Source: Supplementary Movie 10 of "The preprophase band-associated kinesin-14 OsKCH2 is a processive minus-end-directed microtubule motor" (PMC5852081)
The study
The authors purify fragments of OsKCH2, a kinesin-14 motor protein from rice (Oryza sativa), from bacteria and test by TIRF microscopy how they interact with microtubules in vitro. There are no cells in this assay.

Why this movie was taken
It tests a quadruple mutant, GFP-K760A/R761A/R764A/R766A, of the motor fragment GFP-OsKCH2(289-767). Four positively charged residues in the CC2 region, after the motor domain, are replaced by neutral alanine. Many motors are fixed to the coverslip through anti-His antibody, and free microtubules are added with 1 mM ATP (an ensemble microtubule gliding assay). Only the microtubules are shown (red, TMR-labelled tubulin); the GFP motors are not displayed. Microtubules are polarity-marked: the body is dim and the brightly labelled end is the plus end. Single panel; one frame every 5 s for 5 min, with a printed min:sec clock. Scale bar 5 µm.

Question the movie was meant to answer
Do microtubules on a surface coated with this mutant motor move, and if so, how are they oriented relative to any movement?

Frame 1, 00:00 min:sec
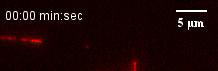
Surface-bound motors are holding stabilised microtubules close enough to the glass for TIRF to light up their TMR-tubulin. The motors, unseen here, are quadruple-mutant OsKCH2 fragments, held on the coverslip by anti-His antibody and supplied with 1 mM ATP. Each motor domain binds the microtubule lattice, hydrolyses ATP and makes a force-producing stroke. Kinesin-14s are known from other work to drive toward the minus end. A fixed motor doing this should push its microtubule the opposite way, so that the bright plus end leads; a plus-end-directed motor would make it trail.

The mutation removes four positive charges from CC2, which probably help the motor keep hold of tubulin's acidic surface. Many motors share each microtubule in this assay, so a filament could still glide even if single mutant motors detach easily. Gliding would therefore show that the motor domain still produces directed force, but not that one motor can walk alone.

At time zero, one microtubule extends into the field with its bright plus-end segment foremost and its dim body behind. A second shows only a short tip, too little to assign polarity confidently. A single frame cannot distinguish gliding from passive attachment, so movement is still untested.

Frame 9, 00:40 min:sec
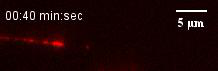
The mutant motors are pushing the microtubule along its own axis with its bright plus end leading, which is the polarity expected of fixed minus-end-directed kinesin-14s. The plus end advances about 3.5 µm in 40 s, roughly 85-90 nm/s, without obvious pauses or reversals. Brighter patches in the dim body travel forward with it, so the whole lattice is sliding rather than growing at its tip. A small spot ahead stays put, arguing against stage drift.

This steady one-way travel suggests that enough motors engage the filament at any moment to keep it both held and driven. Losing the four CC2 charges therefore has not abolished directional force production by the ensemble; whether a single mutant motor is processive remains untested.

The second microtubule's visible end draws back along its own axis by roughly half a micrometre every 5 s and is gone by 15 s. That steady retreat, near gliding pace, favours a filament gliding out of the field over sudden detachment. The end is brighter than most of the first filament's body though less bright than its plus end, and too little lattice shows to compare. Its polarity stays open, and a plus end trailing there cannot be excluded.

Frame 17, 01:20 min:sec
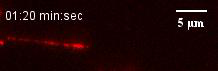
The mutant motors keep pushing the microtubule at an almost unchanged pace: its bright plus end advances about 3.3 µm in 40 s, roughly 80 nm/s, with no visible stall or reversal. The trailing minus end has now entered view and is dim, so the whole filament, about 12 µm long, can be seen gliding plus end first. This strengthens the case for minus-end-directed stroking by the fixed motors.

The brighter lattice patches keep their spacing behind the tip as the rear also moves forward, which fits transport of an intact polymer. The steady speed and nearly straight path suggest that several motors share the filament, so that as one lets go others probably hold and drive it. Such sharing could mask weakened binding by each mutant motor.

From 01:15 a separate bright segment appears at the field edge just behind the minus end, and at 01:20 another shows at the same edge beside the clock. Each may be the plus end of another incoming microtubule, but too little shows to assign polarity or direction.

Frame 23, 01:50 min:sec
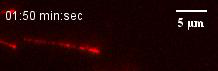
The mutant motors are now driving a second microtubule the same way as the first. The segment seen at the edge was its leading end: it advances about 2 µm in 30 s (roughly 65-70 nm/s), bright at the tip with a dimmer lattice emerging behind, so its plus end most likely leads. The first filament continues at about 80 nm/s with its length and lattice pattern essentially unchanged. The gap between the two widens from about 0.7 to 1.3 µm, which uniform stage drift would not produce. The modest speed difference probably reflects how many motors engage each filament, and how well.

The first microtubule's plus end veers slightly while its rear keeps close to its earlier line. A leading tip not yet caught by the next motor can probably swing thermally, and the motor that captures it sets the new heading.

A third bright segment also advances from the edge near the clock, but the printed digits obscure it and its polarity stays unassigned.

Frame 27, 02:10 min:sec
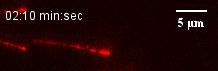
The mutant motors keep all three microtubules gliding the same way, with no stall or reversal. On the first, the bright plus end advances about 1.8 µm in 20 s (roughly 90 nm/s); its faint minus end, harder to place, moves somewhat less. The gap behind the plus-end segment travels with it, so an intact lattice is still being pushed.

The second microtubule now covers about 1.6 µm, near 80 nm/s, so any shortfall against the first has shrunk to a size that one interval cannot separate from measurement error. Its leading micrometre stays about twice as bright as the lattice behind. The cap is weaker than the first's, but plus-end-first remains the likeliest reading.

The third emerges further past the clock digits at about 90-100 nm/s, apparently with a short bright segment leading, which would fit the same polarity. Similar speeds across filaments suggest that the motor cycle, rather than scarcity of motors, sets the pace; in another kinesin-14, Ncd, gliding speed is likewise independent of filament length and so of motor number [PMC5992172].

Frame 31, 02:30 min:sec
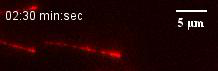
The fixed mutant motors continue to push all three microtubules steadily and in the same general direction, with no stall or reversal. The first microtubule's plus end advances about 1.7 µm in 20 s, near 85 nm/s. The second covers slightly less, about 1.5 µm, and the third moves at about 90 nm/s. The spread is modest, as expected of ensembles of equivalent motors whose local number or orientation may differ a little.

Along its gently curved path, the first microtubule's body slides over nearly the same track that its front had occupied. Surface motors spread along the filament probably hold it laterally while they drive it lengthwise, so the rear follows where the leading tip was captured. The third microtubule drifts slightly away from the other two as it advances; these different headings argue further against stage drift.

Polarity is secure for the first filament, whose bright plus end leads. The second very probably shares it, since its short front segment remains about twice as bright as its lattice; the clock still hides much of the third's body.

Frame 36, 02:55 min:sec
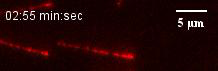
The mutant motors keep all three microtubules gliding at the established pace, with no stall, reversal or visible release. On the first, the plus end and the dim minus end each advance about 2.1 µm in 25 s, near 85 nm/s, and its lattice gaps travel with it, so the motors are still pushing an intact polymer. The second keeps pace, leaving the space between them almost unchanged, and its bright tip still leads.

The third, at about 90-95 nm/s, has moved far enough to expose dimmer lattice behind its short bright front. This strengthens plus-end-first polarity for this filament too, as expected if the fixed motors stroke toward the minus end, although the clock still hides part of its body.

By 02:50 a faint, short segment appears at the field edge, lying across the others' headings, and by 02:55 it looks shorter. It may be the loosely held end of another microtubule moving in and out of the TIRF layer; neither its polarity nor directed gliding can be judged yet.

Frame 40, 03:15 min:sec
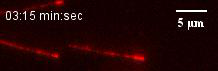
The mutant motors now show their directionality on the third filament as well. It has slid clear enough of the clock to expose a short, bright plus-end segment with a distinctly dimmer body trailing behind it, so its plus end very probably leads too. It advances about 1.9 µm in 20 s (roughly 90-95 nm/s). With the first filament's strong cap and the second's weaker one also in front, bright-end-first gliding on three filaments is what fixed motors stroking toward the minus end should produce, and makes a chance labelling pattern less likely.

The first microtubule's two ends each advance about 1.8 µm (near 85-90 nm/s), so its length is conserved, and the second covers about 1.7 µm. None stalls, reverses or lets go, so the motor ensemble still sustains force despite the missing CC2 charges.

The short crossing segment has shrunk to a trace at 03:00 and is gone by 03:05. It had appeared more than 1 µm long within 5 s, too fast for gliding, so it probably landed or swung into the TIRF layer; its end then drew back over 10-15 s at roughly gliding pace. It may have glided out of the field, though swinging away again is possible, and its polarity is unknown.

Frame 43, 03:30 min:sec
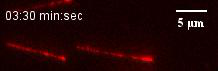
The mutant motors have now carried the second microtubule fully into view, so both of its ends can be compared. Its rear end clears the field edge by about 03:25 and follows the front at a similar pace, giving a filament roughly 10 µm long. The rear has no bright cap, while the leading tip is nearly twice as bright as the rear and about twice as bright as the lattice between. This supports plus-end-first gliding here too, though the cap is weaker than on the first filament, where it outshines the lattice nearly threefold.

The fixed motors keep their pace: the first microtubule's plus end advances about 1.3 µm in 15 s (near 85-90 nm/s) and its minus end about the same, while the second covers about 1.2 µm. The third continues on its diverging heading, and its bright plus-end segment is starting to cross out of the field, with dimmer lattice trailing. None stalls, reverses or detaches, so these motors still sustain directed force as an ensemble.

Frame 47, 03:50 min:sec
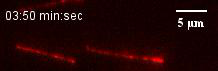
The mutant motors keep driving all three microtubules one way at a steady pace, with no stall, reversal or release. On the first, the bright plus end advances about 1.8 µm in 20 s (near 85-90 nm/s) and the minus end slightly less, within the uncertainty of locating that faint end. On the second, front and rear each advance about 1.5-1.6 µm (75-80 nm/s), so its length is conserved too. As the third's bright front leaves the field, its dim rear, without a bright cap, has come into view above the clock since about 03:40; that contrast strengthens its plus-end-first assignment.

The second microtubule slides along its own axis instead of into the first's track, so its heading is probably set by the motors beneath it.

Measured along their travel, the space between these two is a few tenths of a micrometre wider than at 02:55. The second may have a small speed deficit of about 5%, perhaps from local motor density or orientation. Its leading tip dips in this frame to the brightness of its lattice patches, but at 03:45 it was still the brightest part. One such flicker, probably from varying distance to the glass, does not overturn plus-end-first polarity.

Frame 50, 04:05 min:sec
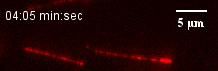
The mutant motors keep pushing all three microtubules one way without stall, reversal or release. On the first, the bright plus end advances about 1.3 µm in 15 s (near 90 nm/s). Its dim minus end slides clear of a faint spot that stays fixed on the glass, which argues again against stage drift. The spot lies exactly where one lay ahead of this filament early on, so it is the same surface-stuck fluorescent material, over which the whole microtubule has now glided. Overlap with it may explain why the minus end seemed to lag at 03:50.

Both ends of the second filament now move at about 90 nm/s, and the space to the first no longer widens. This weakens my suggestion of a lasting speed deficit and fits ensembles working at a common pace.

The third's bright front has left the field, and its dim trailing end slides further out beside the clock in the same direction. It still shows no bright cap, which fits plus-end-first gliding.

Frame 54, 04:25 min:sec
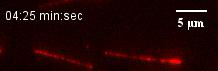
The mutant motors continue to push all three microtubules forward without stall, reversal or release. On the first, the bright plus end and dim minus end each advance about 1.5 µm in 20 s (roughly 75-80 nm/s), slightly below the last interval but within the range seen throughout. The second moves about the same distance, and the third's dim trailing end follows at a similar pace with no bright cap. That dim rear further supports plus-end-first gliding for the third.

The second filament's leading segment has dimmed since about 04:10 from about twice to roughly the brightness of its lattice, while its rear has hardly changed. Bleaching should affect both ends, and the label cannot leave a stabilised tip in seconds, so the front is probably rising partly out of the TIRF layer, held by fewer motors. The contrast at 04:25 therefore says more about height than polarity, and the bright cap that led in the preceding minutes still favours plus-end-first.

A short segment has appeared at the field edge behind the second filament since about 04:10. It may be another incoming microtubule, but it has not clearly advanced.

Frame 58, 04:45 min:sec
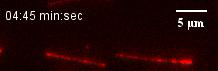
The motors keep pushing all three microtubules forward, and the second now shows how its leading tip finds a new heading. That tip, already dim, continues along its old slant and fades further, becoming faintest and blurred around 04:35 while the rear stays equally bright. By 04:45 it has brightened and lies over half a micrometre closer to the first filament's line, tilting the filament about 5° while its length stays near 10 µm. Fading of the front alone fits a segment briefly held by few motors and fluctuating away from the glass until others caught it, though a flexing tip under steady attachment could look similar. In simulations of kinesin-driven gliding, the leading tip likewise fluctuates until motors capture it [PMC8866476].

The second's rear advances about 1.7 µm in 20 s (near 85 nm/s) without pausing, and the space to the first narrows as its front moves on, so neither filament is consistently faster. The first's plus end and minus end each cover about 1.7 µm (near 85 nm/s), bright end still leading.

The third's dim rear also moves on. The edge segment behind the second has barely moved since 04:10, when gliding would have carried it about 3 µm, so it is probably stuck rather than an arriving gliding microtubule.

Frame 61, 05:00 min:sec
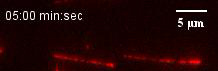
The fixed mutant motors are still driving microtubules one way when the recording ends. The first filament's bright plus end and dim minus end each advance about 1.4 µm in 15 s (roughly 90-95 nm/s), so the intact polymer has glided plus end first for five minutes with no visible stall, reversal or release. This is what fixed motors stroking toward the minus end should produce. The ensemble therefore keeps directed motility without the four CC2 charges, while single-motor processivity is not tested by this assay.

The second filament keeps pace, and its tilt eases slightly as the tip holds its line and the rear follows, supporting capture onto a new heading. Its leading tip has regained about twice the brightness of its lattice and is again its brightest part. Recovery of the same cap after recapture supports the view that the earlier dimming came from distance to the glass, and that this filament too very probably glides plus end first.

The third's dim rear moves further out, while the edge segment again stays put, as expected if stuck. A streak appearing below the second's rear is seen only once and cannot be interpreted.

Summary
OsKCH2 quadruple-mutant motors, fixed on the glass and fuelled by ATP, bind microtubules, stroke along them and push them past. Many motors share each filament, so when one detaches others can probably hold and drive it. From 00:00 to 05:00 the first microtubule's bright plus end led for about 25 µm, averaging 85 nm/s. Once its dim minus end was in view (by 01:20), both ends and the lattice pattern advanced together, showing that an intact polymer slid rather than grew. A second filament entered from 01:15 and a third from 01:20, all moving in the same general direction at similar speeds. The second carried a weaker bright cap in front, which dimmed from about 04:10, was faintest at 04:35 and recovered by 05:00. The third showed a bright front at 03:15 and a dim rear from about 03:40. By 04:45 the second's leading tip had shifted onto a new heading, and its rear followed. None of the three visibly stalled, reversed or detached, while a fixed spot argued against stage drift. Another microtubule end retreated steadily out of view by 00:15.

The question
Yes, microtubules move, and the first glides with its plus end leading, as expected if the fixed mutant motors step toward the minus end. The movie answers this clearly for that filament (00:00, 01:50, 03:15, 04:05, 05:00). The third very probably has the same orientation (bright front at 03:15, dim rear at 03:50 and 04:05), and so does the second: its front was about twice as bright as its lattice for most of its passage (01:50, 02:30, 03:30, 05:00). The end lost by 00:15 was fairly bright but cannot be assigned, so one exception is not excluded and the sample is small. The ensemble keeps directional motility without these four charges. In the study's companion movies, wild-type fragments also glide microtubules plus end first, and single wild-type motors run toward the minus end, whereas single mutant motors show brief or stationary binding without clear runs. Direction thus survives in ensembles, while single-motor processivity appears lost.

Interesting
First, the second filament's front dimmed alone, then brightened on a new heading (04:10-04:45). A leading end held by few motors may fluctuate away from the glass until others capture it. The shift is clear, the cause only plausible. Varying motor density and measuring tip swings and path curvature would test this.

Second, filaments of about 10 and 12 µm glide within about 5% of each other. The motor's ATPase cycle, rather than motor number, may set the pace; gliding by the kinesin-14 Ncd is independent of filament length [PMC5992172]. Yet two wild-type filaments in the companion movie glide at only about 32 nm/s, so the mutant ensemble is some 2.5 times faster. Weaker CC2 binding might reduce drag between motors sharing a filament, but truncated motors lacking this region also glide slowly (about 15-30 nm/s) in theirs, and surface preparation may differ. Confidence is low with one movie each. Titrating motor density and ATP, with wild type alongside, would test it.

Third, all three filaments travel the same general way. In the wild-type movie filaments run in opposing directions, so motors impose no common heading there. Chance or flow alignment during loading could explain it here. Confidence in any cause is low. Mapping headings across many fields, with and without flow, would separate these.

